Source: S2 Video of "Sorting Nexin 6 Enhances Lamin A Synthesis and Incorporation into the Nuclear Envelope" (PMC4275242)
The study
Lamin A is a protein of the nuclear lamina, the layer lining the inside of the nuclear envelope. Sorting nexin 6 (SNX6) is part of the retromer, a complex that sorts cargo between compartments in the cell. The authors use human and mouse cells to ask whether SNX6 has any part in the handling of lamin A, by raising or lowering SNX6 and following tagged or endogenous lamin A.

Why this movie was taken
To follow lamin A over hours in living cells. Human U2OS osteosarcoma cells were cotransfected with GFP-lamin A (green, the only signal shown) and HA-tagged SNX6, which is not fluorescent and cannot be seen. Single panel, 40× air objective on an inverted time-lapse microscope, 37°C, 5% CO2. The movie covers about 8 hours in 64 frames; the exact interval is not stated. No clock or scale bar is visible in the first and last frames. No cells without added SNX6 are shown for comparison.

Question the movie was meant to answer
Where is GFP-lamin A in the cell, inside or outside the nucleus, and does its distribution change over several hours?

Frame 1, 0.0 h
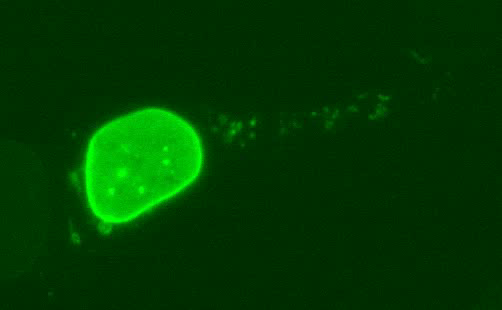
Lamin A belongs in the nucleus. It is made in the cytoplasm as prelamin A, imported through nuclear pores, processed, and assembled into filaments beneath the inner nuclear membrane, where it stiffens the nucleus and anchors chromatin; a smaller, more mobile pool lies in the nucleoplasm. SNX6, a membrane-binding retromer component, normally helps return cargo from endosomes to the Golgi. The experiment asks whether it also handles lamin A, here by following the tagged protein in a cell cotransfected with SNX6.

The cell is in interphase with its lamina assembled: GFP-lamin A forms a continuous, smooth rim around one large nucleus. The haze across the interior probably combines nucleoplasmic lamin with out-of-focus lamina above and below. The brighter intranuclear spots could be lamin aggregates, common on overexpression, or envelope folds seen end-on.

A minor signal lies outside the nucleus, as dim puncta clustered beside it and strung far out to one side, probably along a cell extension. These could be lamin on endosomes or ER, cytoplasmic aggregates, material in lysosomes, or autofluorescence. A small ring-like body touching the nuclear edge could be a bleb, micronucleus or vesicle. With SNX6 invisible and no control cell, neither position nor later movement can be credited to it.

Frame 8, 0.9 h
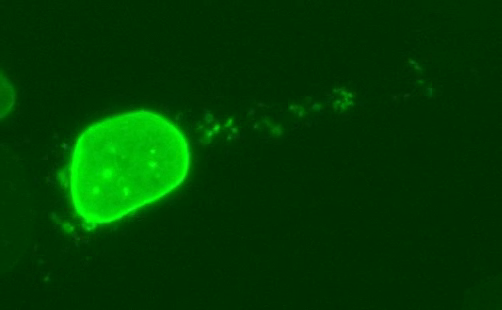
GFP-lamin A stays overwhelmingly in the nucleus, and its lamina holds steady. The rim is unbroken, and the intranuclear spots keep nearly the same arrangement for almost an hour, as expected of lamin structures anchored in a stiff nucleus rather than freely diffusing bodies.

The extranuclear pool is what changes. The cluster beside the nucleus keeps its spacing from it, while the middle groups along the presumed extension draw nearer by a tenth to a fifth of a nuclear width, the outer one becoming more compact. The farthest puncta do not follow; they end about a tenth of a width farther from the nucleus. Such slow group movement could come from retraction of the extension, although its tip seems anchored, with minus-end-directed transport on microtubules as an alternative. It does not show lamin entering the nucleus. The compact group roughly doubles its signal, probably by gathering nearby puncta and perhaps by receiving newly made lamin; a focus change could add to it. Several puncta look ring-shaped, favouring vesicles over solid aggregates, though they remain unidentified.

The ring-like body stays attached but sits closer against the envelope. A fainter neighbouring nucleus moves into view. This cell's own shift is shared by a very dim nucleus beside it, so that part is probably stage drift; the neighbour's advance is not.

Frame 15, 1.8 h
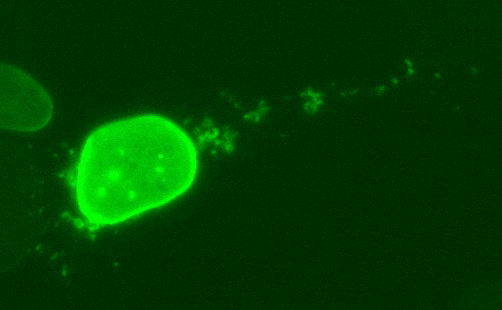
The cell is drawing its extranuclear GFP-lamin A puncta in toward the nucleus, group by group. In the extension, the innermost middle group reaches and joins the juxtanuclear cluster by about 1.5 h. The next group closes nearly half a nuclear width, and the compact cluster about a third. The farthest puncta come in much less and string out in a line, and a faint outermost punctum barely moves. Retraction of the whole extension should pull in its far end most, so the explanation I put first is weakened. Minus-end-directed transport of vesicles along microtubules, probably by dynein, now fits better. In other cells SNX6 binds dynactin, dynein's partner (PMC2714578), but nothing here shows that SNX6 is acting.

Behind the nucleus many more puncta become visible, and the whole extranuclear pool brightens by more than half while the neighbouring nucleus does not, suggesting that lamin is still being made or trapped outside. There a second ring-like body draws up beside the one touching the envelope, making vesicles likelier than a micronucleus. Nothing is seen crossing the envelope.

The rim and intranuclear spots keep their arrangement, so the assembled lamina is stable. The dimmer neighbouring nucleus, also rimmed, advances alongside, probably in a migrating cell.

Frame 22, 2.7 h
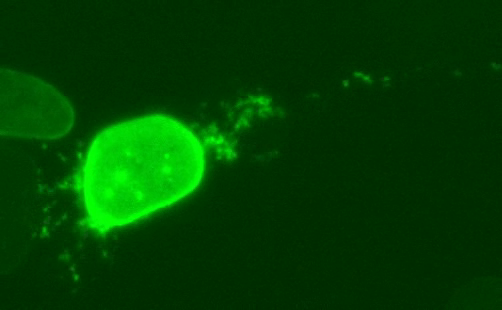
The cell keeps gathering its extranuclear GFP-lamin A near the nucleus. The compact cluster closes nearly half a nuclear width and, by about 2.4 h, merges with the slower middle group, leaving a narrow gap before the juxtanuclear cluster. The string of farther puncta now comes in almost as far, so retraction of the extension, or cytoplasmic flow, is a stronger rival to dynein than I allowed. Against wholesale retraction, an outermost punctum seems to drift outward. Net speed is far below a dynein run in other cells, so any transport is probably intermittent or opposed by kinesin.

Behind the nucleus, puncta grow more numerous, perhaps through arrival, new synthesis or a focus change, and those at its trailing corner crowd into one bright patch on the envelope. Contact is visible; crossing is not.

The rim holds and the intranuclear spots keep their positions, but the central spot is now clearly larger and the nuclear interior about a tenth brighter than at the start. The neighbouring nucleus does not brighten, so imaging alone is an unlikely cause. Newly made lamin adding to existing deposits would explain this, as would envelope folds deepening there. The neighbouring nucleus advances faster than this one, narrowing the distance between them.

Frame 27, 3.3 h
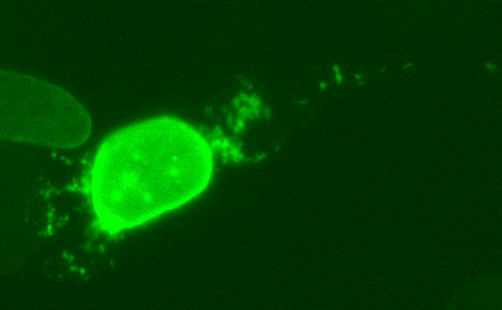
The cell is shortening the string of GFP-lamin A puncta in its presumed extension, and the pattern now favours contraction of the extension, or cytoplasmic flow within it, over dynein acting on each vesicle alone. Inward movement rises steadily with distance: the inner cluster closes about a tenth of a nuclear width, the string beyond it a quarter or more, and a punctum farther out about half. This revises my 1.8 h argument against retraction, although the outermost punctum barely moves; it may sit at an anchored tip or in another cell. Motor transport could still contribute.

Near the nucleus, a faint line of puncta joins the juxtanuclear cluster, and the larger cluster compacts. The rear puncta largely travel along with the nucleus, so most are probably tethered nearby.

The rim and bright corner patch persist. The intranuclear spots stay in place but keep enlarging, the central one spreading toward its nearest neighbour. Their fixed positions tie them to the nucleus or its envelope rather than to cytoplasm drifting past, but do not show where the added lamin came from. The neighbouring nucleus advances about twice as far as this one.

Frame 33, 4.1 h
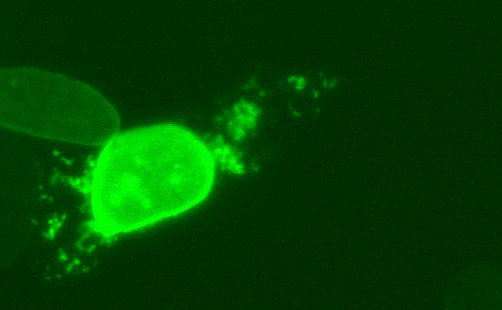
The cell now pulls in the whole extension carrying the GFP-lamin A puncta, probably because its far tip has lost its grip on the substrate. The outermost punctum barely moves at first, then speeds up, travelling more than a full nuclear width and joining the compacting outer group by about 4.1 h. Puncta midway along the string come in about two-thirds of a width, and the nearest group about a third. This gradient and acceleration fit an anchored process that detaches and contracts, probably through actomyosin, carrying its contents along. It settles one doubt from 3.3 h: that punctum almost certainly belongs to this cell. Dynein may still add to the gathering.

Beside the nucleus, the clusters only compact slightly, while the groups behind it become denser and brighter. Inside, the rim persists but the central spot spreads into an irregular, star-like patch reaching toward the spots around it. This is a real change in lamin distribution within the nuclear outline; growth of a lamin deposit, envelope folding or overlying material could each cause it. The neighbouring nucleus advances, most sharply at the end, until its edge meets or overlaps this one; their lamina rims remain distinct, so fusion is not indicated.

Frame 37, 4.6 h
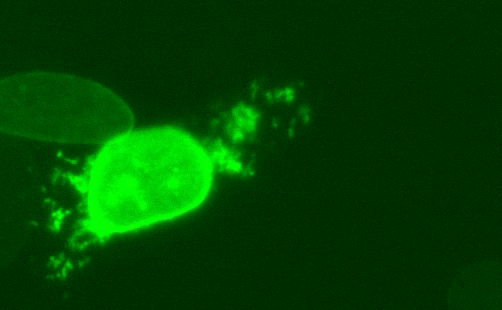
The cell's extension is still shortening, but the contraction is running down: only its outer part moves appreciably. The outermost GFP-lamin A puncta come in by about a quarter of a nuclear width, fastest in the first minutes and more slowly afterwards, while the large compact cluster and the juxtanuclear cluster barely move. This fits a detached process whose tension is being spent, or whose contents are crowding against material already packed near the nucleus. The outer puncta now bend into an arc around the compact cluster, probably because the tip is becoming blunt and rounded. Dynein could still contribute, but it is not needed to explain this pattern.

On the opposite side, one cluster edges slightly nearer the envelope while the group below it does not, so there is no general inward sweep there. The rim and corner patch persist, but the central intranuclear patch now merges with the two spots nearest it into one broad bright area, while the spots farther off remain separate. Lamin is therefore being redistributed or added locally, or the envelope is folding there; no material is seen crossing from outside. The neighbouring nucleus slides farther over this one's margin, both keeping their outlines, which suggests overlapping cells at different heights.

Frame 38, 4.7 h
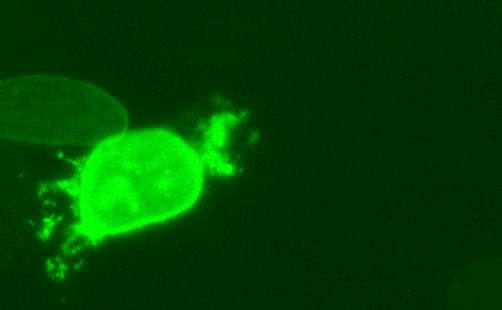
The cell's extension contracts again, abruptly, which corrects my 4.6 h reading that contraction was running down. Within minutes the outermost GFP-lamin A puncta come in by about a third of a nuclear width relative to the nucleus, and the compact cluster by about a fifth, merging with the juxtanuclear cluster, which keeps its place. This sudden, graded collapse suggests that a remaining adhesion gave way and actomyosin tension was released. The same recoil would explain why the nucleus shifts away from the extension while several puncta on its opposite side lag behind. Those puncta, with the faint distant nucleus almost still, argue against stage drift. Dynein acting on individual vesicles is not needed here.

The merged mass looks brighter, probably because existing lamin-bearing material is packed more thickly, not because new lamin has been made. The nuclear rim and intranuclear spots keep their pattern even as the nucleus is displaced, so the stiff lamina moves as a unit, again without visible entry.

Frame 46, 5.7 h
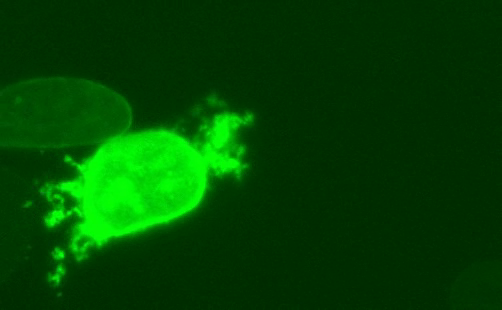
The cell's extension has essentially finished collapsing, so bulk gathering on that side has stopped. By about 5.2 h the last separate GFP-lamin A punctum has joined the mass or faded there. The mass then keeps its shape and place beside the envelope for the rest of the hour, as expected once tension is spent.

On the opposite side the puncta keep rearranging in different directions. A small group below the corner patch folds into the curved strand attached there, and the middle cluster edges slightly nearer the nucleus. The lower clump instead splits into a line and lags as the nucleus creeps away. Such mixed motion points to local tethering, cytoplasmic flow or intermittent motor transport, not one contraction. A thin stalk tipped by a punctum stays joined to the nuclear edge throughout; it could be a membrane tubule or aligned vesicles.

The rim persists, but inside it the bright area broadens and blends toward the corner patch, and fainter patches appear elsewhere, so most original spots are hard to pick out. In other cells lamin A overexpression makes the envelope fold and invaginate (PMC9243388), which could look like this; deposits or overlying material could too, and over a quarter of the interior is now saturated. No material is seen crossing the envelope. The neighbouring nucleus makes no net advance over this one.

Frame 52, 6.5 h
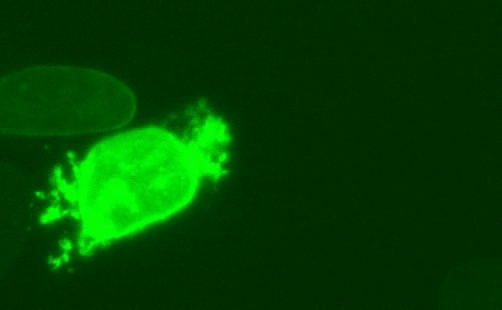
The cell resumes drawing its extranuclear GFP-lamin A inward, from both sides, so my 5.7 h statement that bulk gathering had stopped was premature. The collapsed mass shortens, its outer edge closing by about a sixth of a nuclear width: its base spreads along the envelope early on, then its outer projections fold in. Opposite, the lagging clump jumps about a tenth of a width nearer at roughly 5.8–6.0 h, then slows, while the curved strand compacts against the corner patch and the middle cluster largely keeps its distance.

Gathering on both sides suggests the whole cell is contracting or rounding, with the brief jump perhaps an adhesion giving way. Dynein-driven clustering, as in aggresome formation in other cells, could add to it.

The mass now obscures the rim it abuts, which could be overlap above or below the nucleus and does not show entry. Elsewhere the rim persists. Inside, the central bright area has joined the corner patch and curves around a darker round region, perhaps a nucleolus left free of lamin. The original spots around it are no longer separate. The neighbouring nucleus slides off this one's margin with its outline intact, supporting overlap, not fusion.

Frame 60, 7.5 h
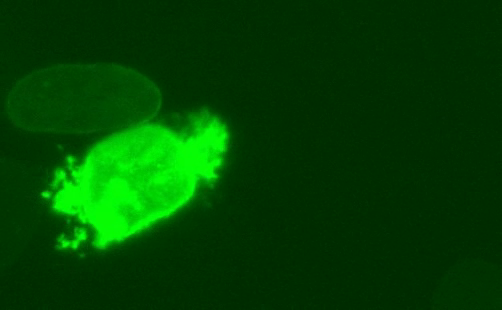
The cell keeps packing its extranuclear GFP-lamin A against the nucleus. On the left-behind side the lower clump first swings from trailing behind the corner to lying level with it, by about 7.0 h. The middle cluster's separate fingers then fill into a dense mass on the envelope, mostly after 7.1 h. Opposite, the collapsed mass loses its tall projections and broadens at its base. This two-sided gathering supports whole-cell contraction, with dynein-driven clustering still possible.

The nucleus itself now changes: its outline narrows by less than a tenth, its pointed corner draws inward, and the dark area inside it, beside the corner patch, shrinks as the bright area closes around it. Where the collapsed mass abuts, bright signal also extends farther inside the nuclear outline. Squeezing by the contracting cytoplasm could buckle the lamina at both places, but tilt, slight defocus or overlying puncta would look similar, so this is not evidence of entry. The free stretches of rim persist; only a few small spots away from these patches can still be matched to earlier ones.

The neighbouring nucleus advances about a fifth of a nuclear width, fastest at the end, and meets this one's margin again with its outline intact.

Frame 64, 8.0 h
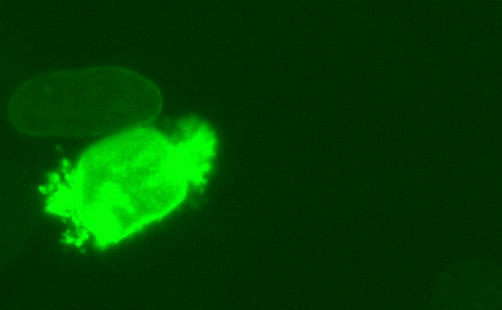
The cell moves its nucleus and perinuclear GFP-lamin A together, so whole-cell contraction remains the best explanation. After about 7.7 h the nucleus slides about a twentieth of its width away from the collapsed extension. The attached mass follows, closing only slightly on the envelope, while the middle cluster on the other side is carried partly along. The lower clump had already edged toward the corner by 7.7 h, and the advancing nucleus narrows that gap further. The distant nucleus is still, so this is not stage drift.

The corner patch barely moves, so the nucleus seems to pivot or shear around it, perhaps because the cytoskeleton holds that corner. The free rim persists, but broad bright areas now occupy much of the interior and most original spots cannot be identified. The neighbouring nucleus stays in place, its upper contour slightly dented at the end.

Over eight hours, extranuclear lamin A has grown from a few dim puncta into dense masses against the nucleus, and lamin signal within the nuclear outline has spread from discrete spots to patches. No outside body is seen crossing the envelope; saturation and overlap could hide transfer, and without a control SNX6's part remains open.

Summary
Lamin A is normally imported into the nucleus and assembled into a stiff lamina beneath the inner envelope. At 0 h the cell shows this lamina as a smooth GFP-lamin A rim, with discrete intranuclear spots and dim puncta outside, some strung along a presumed extension. By 2.7 h the inner puncta have gathered near the nucleus, while the extension's far puncta at first stay behind. From about 3.3 h inward movement increases with distance, and by 4.1 h the far tip has come in, as if an anchored extension had detached. A further collapse near 4.7 h brings the main clusters together, and the last separate punctum is gone by about 5.2 h. From 5.8 h material packs against both sides of the nucleus, forming dense masses by 8.0 h. Cell contraction best explains the large movements; dynein may assist. Alongside this, the outer signal grows steadily for almost six hours, and the intranuclear spots enlarge in place and merge into broad patches. The free rim persists, and the nucleus narrows slightly late.

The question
The movie answers this partly. GFP-lamin A is in both places: overwhelmingly in the nucleus at 0 h, with a scattered outer pool holding about 4% of the signal. By 5.7 h that pool holds about a quarter, an overestimate to the extent that the saturated nucleus is undercounted, and by 8.0 h it abuts the nucleus on two sides. So its distribution does change, by growth outside as well as by movement toward the nucleus. Signal inside the nuclear outline also changes, but entry of the outer material is not shown: growing deposits, folded envelope or overlying material would look alike in one saturated plane. In a companion movie of a similarly transfected cell carrying an endoplasmic reticulum marker, several extranuclear lamin A puncta overlap rounded bodies with that marker, so ER-derived membrane is a plausible location here, though untested in this cell. SNX6 is invisible, its expression in this cell is unconfirmed, and there is no control, so its role is untested.

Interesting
1. The extranuclear signal rises about tenfold between 0 and 5.7 h, while the neighbouring nucleus dims slightly. One cluster in the extension brightens two- to threefold while still apart from the large clusters. Packing explains the sudden brightening at 4.7 h, when total outer signal on that side does not change, but not the slow rise. Continued synthesis, blocked import or impaired clearance could contribute; focus changes could add a little. Growth is fairly certain, its cause is not. Photoconvertible lamin A, cycloheximide and z-stacks would help.

2. The dimmer neighbouring nucleus has a rim but no obvious bright puncta outside it. The outer pool may therefore appear only at high lamin A doses. Confidence is low, with one neighbour and dim puncta possibly undetected. Inducible expression or tagging at the endogenous gene, with and without SNX6, would test this, with endosome, lysosome and ER markers to identify the puncta.

3. The intranuclear spots keep fixed positions in the nucleus while enlarging, visibly by 2.7 h, before the large collapse at 4.7 h. That favours structures in the nucleus or its envelope over passing cytoplasm, at least early on; later patches near the outside masses could be overlap. Lamin overexpression causes envelope folding in other cells (PMC9243388), and newly formed invaginations take up newly made lamins (PMC5547041), so folding fed by new lamin is one possibility. Confidence is high for the change and low for its cause. Confocal sections with an envelope membrane marker, FRAP, and myosin inhibition to test squeezing could separate these.

